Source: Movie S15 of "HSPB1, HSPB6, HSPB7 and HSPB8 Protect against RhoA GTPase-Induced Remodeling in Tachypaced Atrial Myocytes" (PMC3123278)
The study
The authors pace HL-1 cells, a mouse atrial myocyte line, at a fast rate as a culture model of atrial fibrillation. They overexpress human small heat shock proteins (the HSPB family) one at a time and examine calcium signals, the actin cytoskeleton and RhoA activity.

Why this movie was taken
It belongs to a set comparing cells with and without knockdown of the cells' own HSPB1. These cells are from the mock arm: they received the mock construct (the control for HSPB1 siRNA) for 5 days, were transfected with HSPB7 one day before pacing, and were then paced at 4 Hz for 8 hours. They were loaded with the calcium dye Fluo-4 (green, brighter when calcium rises) and filmed live on a spinning-disc (Nipkow) confocal with a 40x objective at 37°C, stimulated at 1 Hz during recording. Single panel, 200 frames. The caption gives 2 ms between images, but no clock is printed, so the real duration is uncertain. No scale bar.

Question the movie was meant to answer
How does calcium behave over time in these HSPB7-transfected, mock-treated cells after 8 hours of fast pacing?

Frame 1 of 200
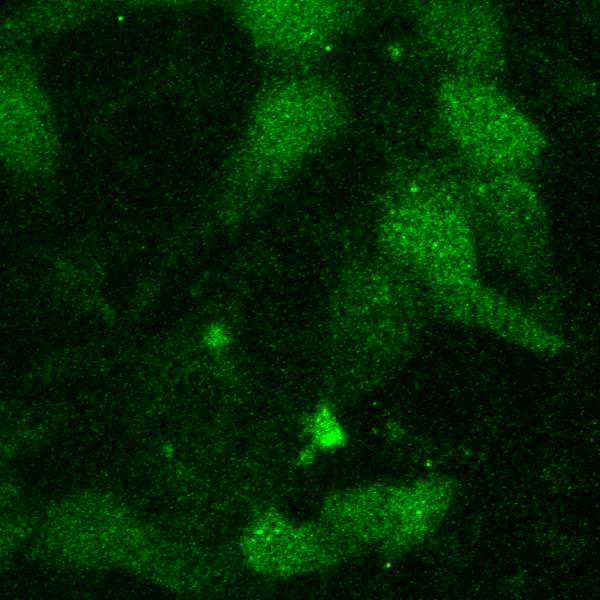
HL-1 atrial myocytes turn each electrical stimulus into a calcium transient. Depolarisation opens L-type channels, the entering calcium triggers ryanodine receptors to release more from the sarcoplasmic reticulum, and SERCA and the sodium-calcium exchanger then clear it. Gap junctions can spread excitation between touching cells, so a healthy layer tends to flash together. In other work on this line, hours of fast pacing shrink these transients, partly through loss of L-type current. Here the cells carry extra HSPB7 and still have their own HSPB1, and the 1 Hz test stimulus asks whether release and clearance survived 8 hours at 4 Hz.

At this moment the myocytes hold low to moderate Fluo-4 signal, spread through the cytosol with no wavefront or local release site evident. They are probably between beats, although one frame cannot separate resting calcium from a weak or fading transient. Plump and elongated cells lie in loose contact, and their differing brightness may reflect dye loading, thickness or focus as much as calcium. The small, compact, very bright body between the cell groups is probably a dying cell or fragment with uncontrolled calcium or trapped dye. The bright specks inside several cells probably mark dye in organelles. Only change over time will show whether these cells respond.

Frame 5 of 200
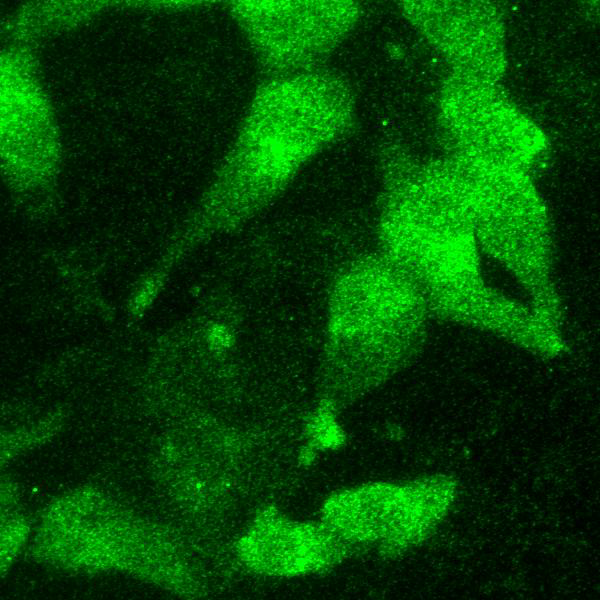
The myocytes have fired a calcium transient, so excitation still triggers release after 8 hours of fast pacing. Fluo-4 stays low for the first three frames, jumps in the fourth and climbs further in the fifth, which settles that the opening frame was diastole. Separate groups rise in the same frame with no travelling front, as expected if the field pulse depolarises them together, though fast gap-junction spread could look the same. Calcium rises throughout each cell body and into the thin processes, which fits L-type entry recruiting ryanodine receptors at many sites. The brightest central zones may reflect cell thickness or dense reticulum around the nucleus.

The flat cells respond better than their dimness suggests. The dim cell in the central group more than doubles its signal; the clearer flat cell beside it stays faint in absolute terms but also roughly doubles its own resting signal, and a second rises by nearly half. Flat cells therefore probably hold little dye or lie thinly in the focal plane rather than failing to release. The compact bright body hardly changes, supporting debris or a dead cell. A rise within one or two frames would be very fast at 2 ms per image, so the true interval is probably longer.

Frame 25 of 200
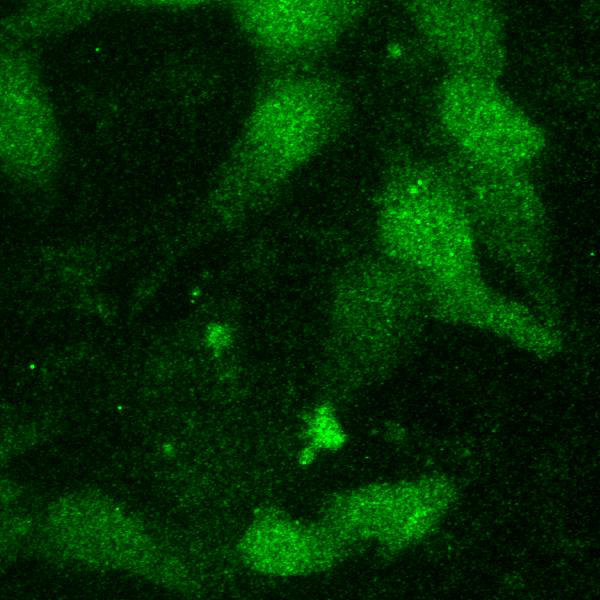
The myocytes have passed the peak of the transient and are clearing calcium, so removal still works alongside release after the fast pacing. Fluo-4 is brightest around frame 7, three frames after onset, then falls to near its pre-beat level by frame 25. This fast rise and slow decline fits brief ryanodine receptor opening followed by slower pumping, probably mostly SERCA refilling the reticulum with sodium-calcium exchange extruding the rest. A fall over 36 ms would be implausibly fast for HL-1 cells, again suggesting that the true interval exceeds 2 ms.

Decay is uneven. The long thin process and the dim cell of the central group lose half of their rise by about frames 10 and 12, while the spindle-shaped and large central cells take until about frame 16. Thin regions have more membrane per volume, and nuclear calcium typically lags; clipped peaks can lengthen the apparent decay of the brightest cells only a little. The compact body holds steady, supporting a non-excitable fragment. No second rise interrupts the decay: the small swings every four frames also affect the compact body and empty background, so they are imaging flicker.

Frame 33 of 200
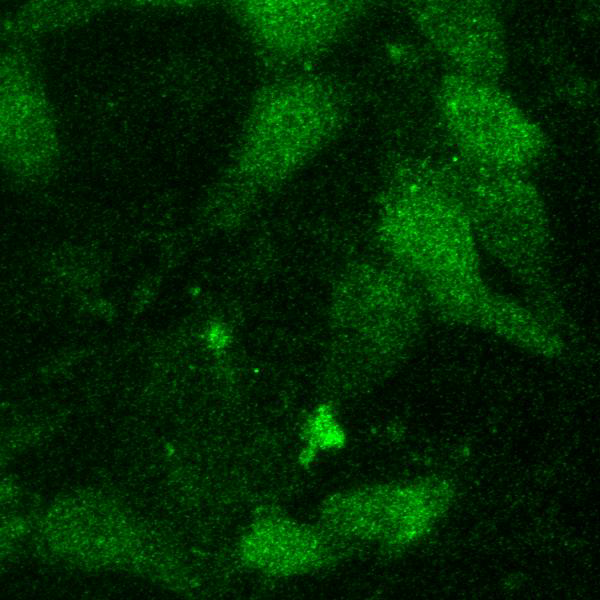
The myocytes are finishing clearance and settling into diastole. Fluo-4 falls only slightly over these eight frames, mostly in the thick cell bodies, while the dim cell of the central group and the flat cells hardly change. This slow tail is expected: as cytosolic calcium nears rest, SERCA and the sodium-calcium exchanger have less to work on, and calcium coming off buffers, including the dye, prolongs the end of the decay.

In the spindle-shaped cell above the central group, the brighter middle seen at frame 25 has evened out with the surrounding cytosol. That fits a nuclear region emptying late by diffusion through its pores, although without a nuclear marker cell thickness remains an alternative.

No cell shows a wave or a second release. The brief pinpoints last a single frame and also occur outside cells, so they are probably detector noise rather than calcium sparks. So far the reticulum shows no visible diastolic leak, though small events could be lost in this noise.

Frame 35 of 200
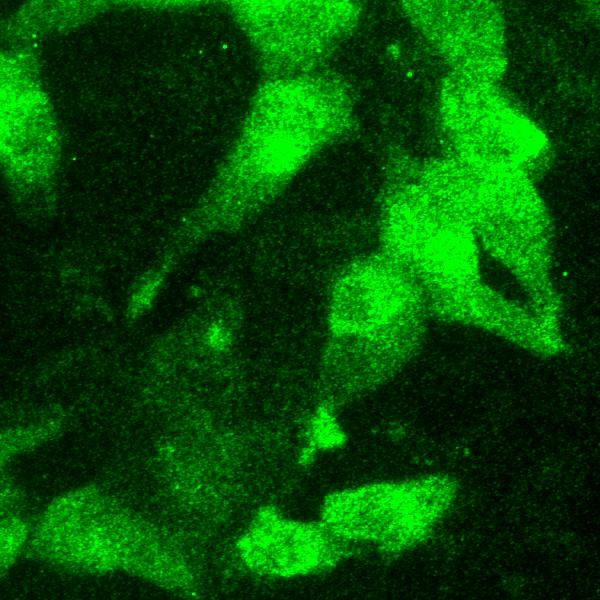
The myocytes fire a second transient, so the reticulum refilled enough during diastole to release strongly again. Fluo-4 begins rising in frame 34 and climbs much further in frame 35. All the responsive groups start together, again with no visible front, and the dim cell of the central group goes from barely visible to bright. The compact body does not follow.

The upstrokes began at frames 4 and 34, 30 frames apart. If each follows one 1 Hz stimulus, a frame lasts about 33 ms, which makes the rise and decay plausible for HL-1 cells and argues against the captioned 2 ms.

Release is uneven inside cells. In the spindle-shaped and large central cells a compact zone, dimmer at rest than the rounded area beside it, overtakes that area by frame 35. Thickness would make a zone bright at rest too, so this one probably marks cytosol rich in reticulum and ryanodine receptors. The rounded area rises later and less, as expected of a nucleus filling by diffusion; in rat ventricular myocytes nuclear calcium likewise appears with a delay and decays more slowly (PMC6373492). The flat cells stay dim but roughly double or rise by half over their own rest, so they too release.

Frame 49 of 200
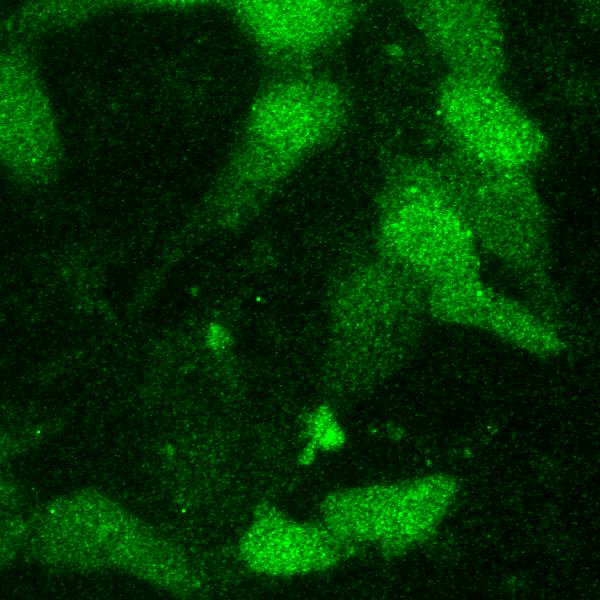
The myocytes have peaked and are clearing the second transient without a visible extra release, so one stimulus again gives one rise and one decay. The cells peak together less closely than they start: the dim cell of the central group is already fading by frame 37, while the paired cells below the compact body peak around frame 38. By frame 49 calcium has fallen widely but not fully. The differences probably reflect each cell's balance of release and pumping.

The rounded areas beside the early compact zones now stand out in the spindle-shaped and large central cells, because they stay bright while the zones empty. The early zones are probably reticulum-rich release sites next to the nucleus, and the late areas nuclei filling and emptying by diffusion. One flat cell supports this, keeping a nucleus-sized disc around frame 40 as its surrounding cytosol dims.

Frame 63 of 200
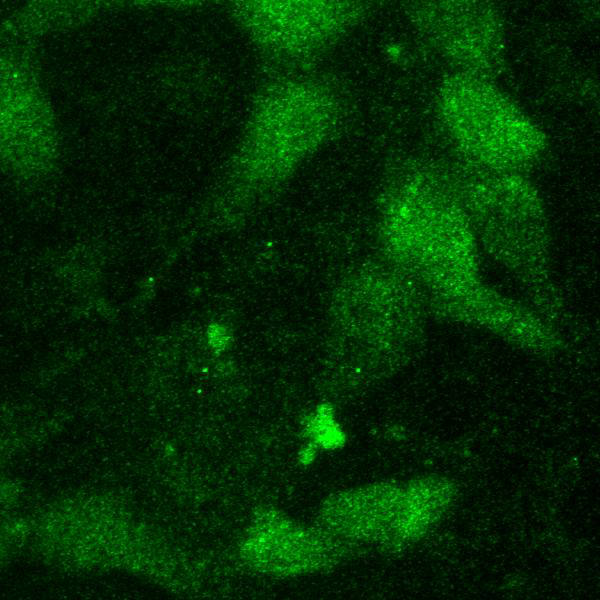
The myocytes are completing clearance of the second transient and reaching diastole with no extra release. Fluo-4 falls across the responsive groups mainly up to about frame 58 and then changes little, the same slowing tail that followed the first beat. SERCA and the sodium-calcium exchanger therefore seem to restore rest in time for the next stimulus, due about now if the 30-frame spacing holds.

In the spindle-shaped cell, the rounded area that was still bright at frame 49 has blended into the surrounding cytosol, which supports a nucleus emptying late by diffusion. The large central cell also evens out, and small bright specks emerge near its upper end as the cytosol dims. Several keep their place across frames, so they are probably dye held in organelles rather than calcium sparks, which would be brief. No wave starts from them. Small brightness swings between neighbouring frames affect many cells at once and are probably imaging flicker, not renewed release.

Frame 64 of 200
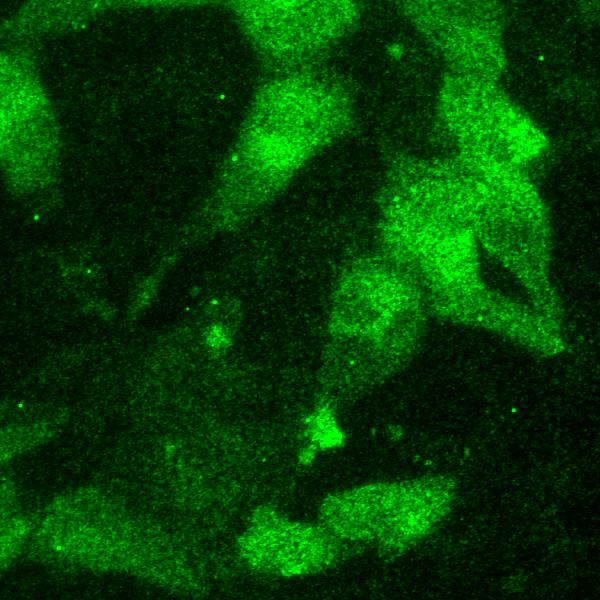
The myocytes fire a third transient, again 30 frames after the last upstroke. This regular spacing fits one release per 1 Hz stimulus, with no dropped or extra beat so far. Within a single frame Fluo-4 rises in all the responsive groups, including the dim cell below the large central cell and the spindle-shaped cell's thin process. That again suggests that the field pulse opens L-type channels across the field almost at once, although gap-junction spread faster than one frame cannot be excluded.

Release is already uneven inside cells. In the spindle-shaped and large central cells the compact zones of the second beat again lead. Because these zones are not the brightest parts at rest, their lead supports local regions rich in reticulum and ryanodine receptors rather than simple thickness. The flat cells again rise in step with the rest: dim in absolute terms, but one gains about half of its resting signal in this first frame, much as the bright cells do. They probably hold little dye in the focal plane. The compact body stays unresponsive.

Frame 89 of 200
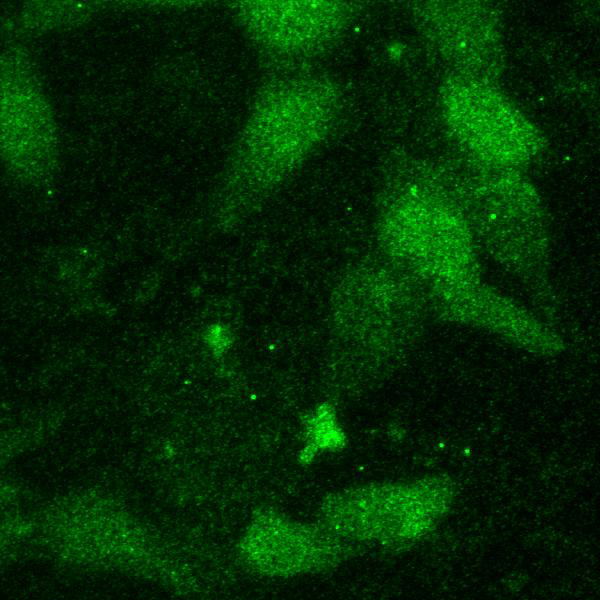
The myocytes complete a third release and clear most of it, returning close to diastole without a second rise. Fluo-4 peaks around frame 67, falls steeply to about frame 77, then declines slowly. If frames are about 33 ms apart, the cells lose half of their rise between roughly 0.25 s (dim cell, right-hand neighbour) and 0.5 s (cell at the upper right) after onset, which is plausible for SERCA and sodium-calcium exchange in HL-1 cells.

The large central cell repeats its spatial sequence: calcium starts strongest in the compact zone beside the gap, but by frame 72 the adjoining rounded area stands out while its right-hand neighbour has already dimmed. The flat cell again shows a nucleus-sized disc near the peak. This recurrence strengthens the idea of nuclei filling and emptying behind the cytosol; thickness alone would not delay a signal.

The dim cell and thin process again clear early. Beat-to-beat alternation is absent so far: in the dim cell, the right-hand neighbour and the clearer flat cell, whose peaks are hardly clipped, the three rises agree within about 5%.

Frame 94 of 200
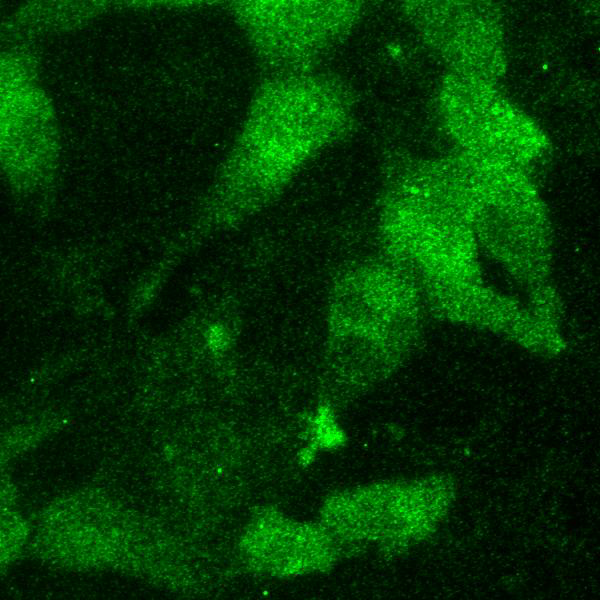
The myocytes rest through frame 93, then fire a fourth transient in frame 94, exactly 30 frames after the third. Four evenly spaced upstrokes support one-to-one capture of the test stimulus, and the quiet diastole before this one shows no early release or wave. Fluo-4 rises in all responsive groups within this single frame, reaching the tip of the spindle-shaped cell's thin process, and the clearer flat cell rises by about half over its resting level, while the compact body stays unresponsive.

This frame probably catches release early, before calcium evens out inside the cells. The neighbour to the right of the large central cell brightens around an oval area that stays dimmer, and in the large central cell the surrounding cytosol catches up with the rounded area that stood out at rest. Both fit ryanodine receptors filling the cytosol first while nuclei, which lack reticulum inside, lag behind. Without a nuclear marker, a thin region or vacuole could also explain the dim oval.

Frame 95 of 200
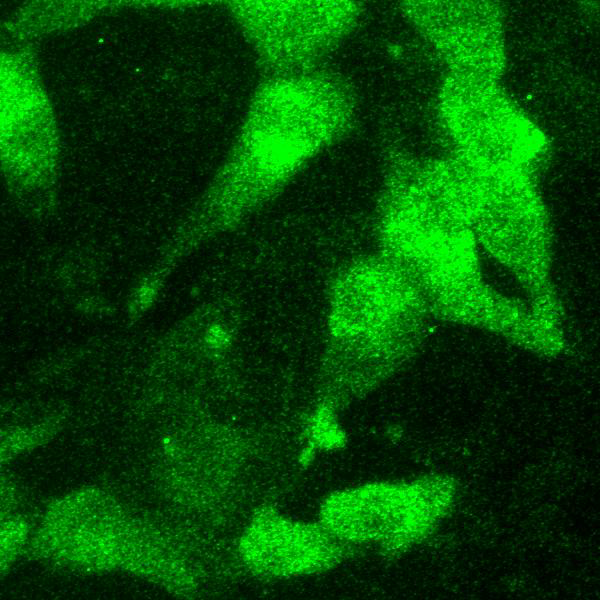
The myocytes are still in the steep upstroke of the fourth transient, with release outrunning removal. Fluo-4 climbs much further in this one frame across all responsive groups, including the dim cell below the large central cell, whose tapering end now shows. The compact body at its tip does not follow. At about 33 ms per frame, the rise is spread over at least two frames, matching the second beat.

Calcium has become less even inside the cells. The compact zones of the spindle-shaped and large central cells strengthen. They are dimmer than the rounded areas beside them at rest, so thickness cannot explain them, and clipping at the peak would hide part of their lead; they probably mark where reticulum is dense and release accumulates most. The dim oval in the right-hand neighbour has partly filled while staying below its surroundings. That fits a nucleus receiving calcium late and weakens the vacuole idea, since a dye-free vacuole should stay dark; a thin region remains possible. The clearer flat cell has doubled its own resting signal, keeping pace with its brighter neighbours.

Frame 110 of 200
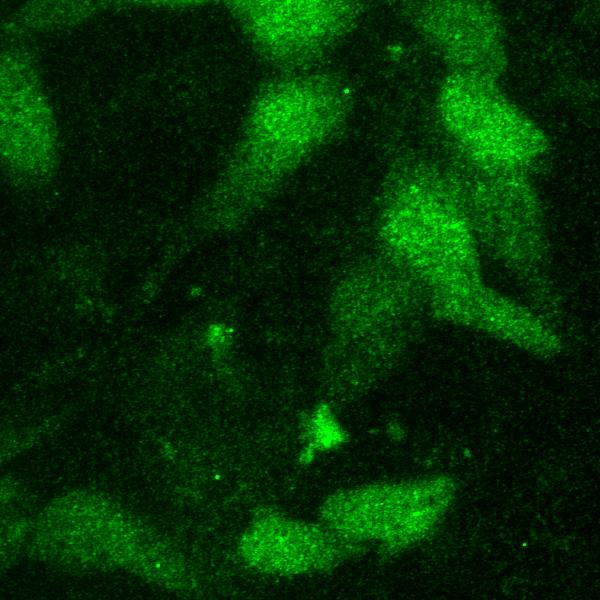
The myocytes peak and clear most of the fourth transient, again with no second release. Fluo-4 is strongest around frames 96 to 98, then falls across all responsive groups. By frame 110, about half a second after onset if frames last 33 ms, the cells are well into the decay but not yet fully at rest.

Touching cells clear at clearly different rates. The dim cell below the large central cell and the right-hand neighbour have lost half of their rise by about frame 102, while the large central cell needs until about frame 106 and the cell above that neighbour until about frame 108. Gap junctions, if open here, therefore do not equalise calcium on this timescale, and each cell probably relies on its own SERCA and exchanger. The HL-1 line is itself known to be functionally mixed, and its clones differ in how fast calcium decays (PMC3938655). Uneven HSPB7 uptake could contribute, but no marker shows which cells took it up.

In the spindle-shaped cell, the lower bright zone of frame 95 gives way to a rounder area beside it, repeating the nucleus-like late decay.

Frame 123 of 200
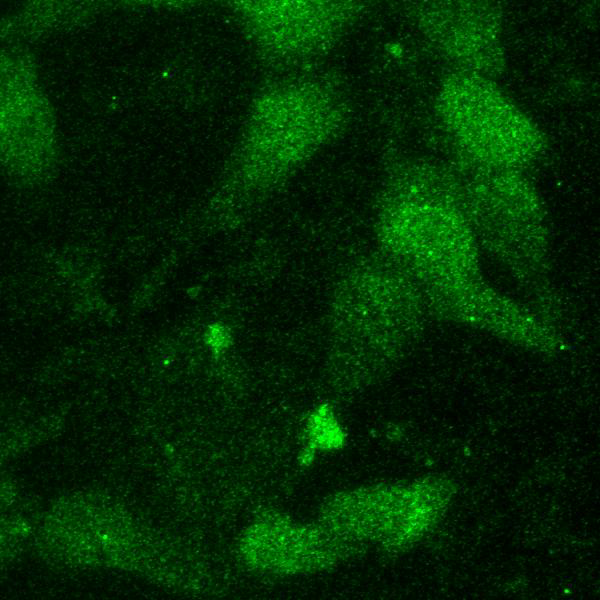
The myocytes finish clearing the fourth transient and reach diastole, with no extra release. Fluo-4 falls in the spindle-shaped cell, the large central cell and the cell at its upper right mostly by about frame 119, then creeps down until the end of the interval. The dim cell and the right-hand neighbour, which cleared early, hardly change. The small rise around frame 112 affects the whole field at once, so it is probably imaging flicker.

By frame 123 the large central cell's rounded area has lost its late excess and matches the cytosol just around it. That fits a nucleus that has nearly emptied, the last compartment to do so; in rat ventricular myocytes slow nuclear decay keeps nuclear calcium from falling as far as the cytosol between beats (PMC6373492). The bright patch in the far part of the right-hand paired cell was already there in earlier rests, such as frames 63 and 93, so it is a resting feature, perhaps dye in organelles. No cell rises ahead of the next stimulus.

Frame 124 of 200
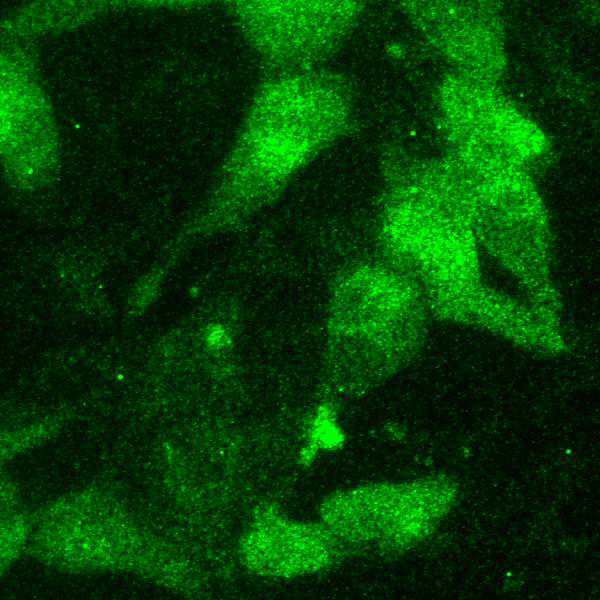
The myocytes fire a fifth transient, once more 30 frames after the last, so one release per test stimulus continues and the reticulum has refilled in time for each beat. Fluo-4 rises within one frame in all the responsive groups, out to the end of the spindle-shaped cell's thin process, with no visible front. The clearer flat cell again gains about half of its resting signal, and the compact body shows no comparable rise.

The field looks brighter than at the fourth onset, frame 94, but most of that is imaging flicker: each cell has risen by nearly the same amount as it had there. The test stimulus therefore meets each cell at the same point of its cycle, and the first step of release repeats closely from beat to beat.

In the large central cell, brightness shifts from the rounded area toward the cytosol beside the gap. The right-hand neighbour and the dim cell below also brighten unevenly around dimmer patches. All fit cytosolic release ahead of nuclear filling.

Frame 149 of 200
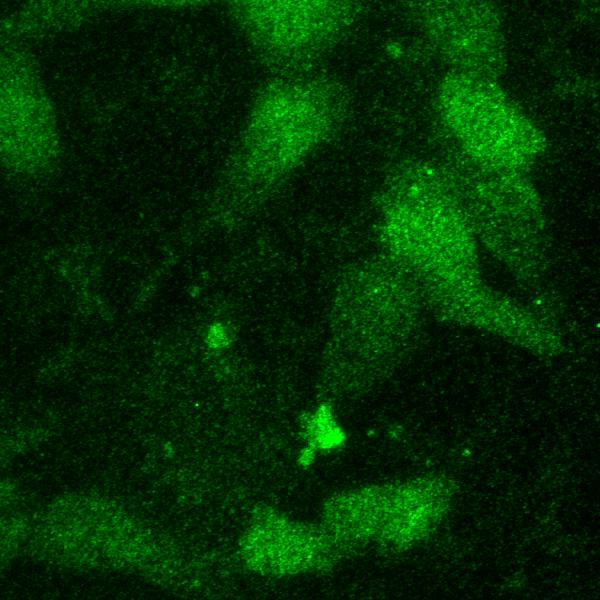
The myocytes carry the fifth transient through its peak and most of its clearance with no second release, so SERCA and the sodium-calcium exchanger keep pace with repeated loading. Fluo-4 is very bright by frame 128, falls fastest until about frame 137, then more slowly to near rest by frame 149.

The dimmer patches seen at onset in the dim cell and the right-hand neighbour have largely filled by frame 128, and a flat cell again shows its nucleus-sized disc. Both fit calcium diffusing into nuclei after cytosolic release. By frame 132 these two cells are already fading while the large central cell stays bright, repeating the fourth beat's order. Clearance rate therefore looks like a stable property of each cell, perhaps its pump content or buffering, rather than chance.

The spindle-shaped cell's thin process empties early, but the large central cell's broader arm stays visible to frame 149, so narrow shape alone does not guarantee fast clearance.

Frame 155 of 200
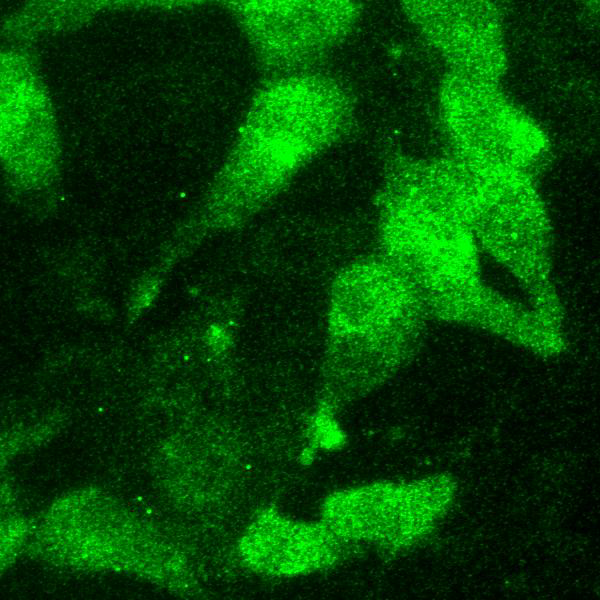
The myocytes rest through frame 153, then fire a sixth transient in frame 154, again 30 frames after the last, so release still follows at a steady one per presumed 1 Hz stimulus. Fluo-4 rises in all responsive groups within that frame and climbs much further in frame 155, while the compact body does not follow. The two-frame climb fits L-type entry recruiting ryanodine receptors faster than SERCA and the exchanger can remove calcium.

The dim cell below the large central cell lights up in its rounded upper part, as a brighter rim around a slightly dimmer middle that is filling by frame 155. That again fits cytosolic release ahead of the nucleus. The spindle-shaped and large central cells regain their compact bright zones, and a flat cell's faint disc begins to emerge, already about double its resting level.

The cells do not climb equally fast: by frame 155 the dim cell has completed about nine tenths of its rise, the paired cells only about two thirds. Release therefore probably builds at each cell's own pace even though all are triggered together. The bright patch in the far part of the right-hand paired cell is present through the whole rest before this beat, as a resting feature should be.

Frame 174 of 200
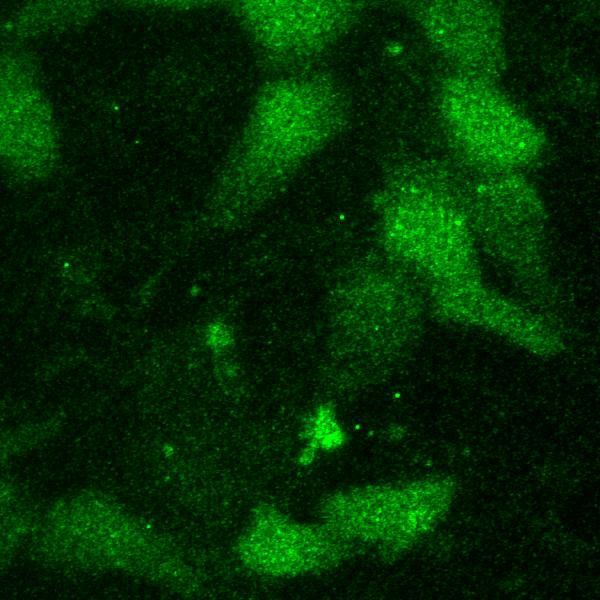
The myocytes take the sixth transient through its peak and most of its clearance with no second release, so the reticulum is again being refilled ahead of the next stimulus. Fluo-4 is strongest around frames 156 to 158 in most cells, falls widely by frame 165, and approaches rest by frame 174.

The dim cell peaks near frame 156 and has lost its bright rim by frame 158, when the large central cell and the paired cells are only at their peak. The slow-clearing paired cells were also slower to rise, so cells probably differ in how long release lasts, perhaps through L-type current or action potential duration, as well as in clearance rate. Clones of the HL-1 line are known to differ in both rise and decay times (PMC3938655), so some of this variety may predate the pacing. The right-hand neighbour and thin process also fade early.

The flat cell's disc appears near the peak and fades again. In the large central cell, specks stand out again at its upper end as the cytosol dims, supporting dye held in organelles rather than sparks.

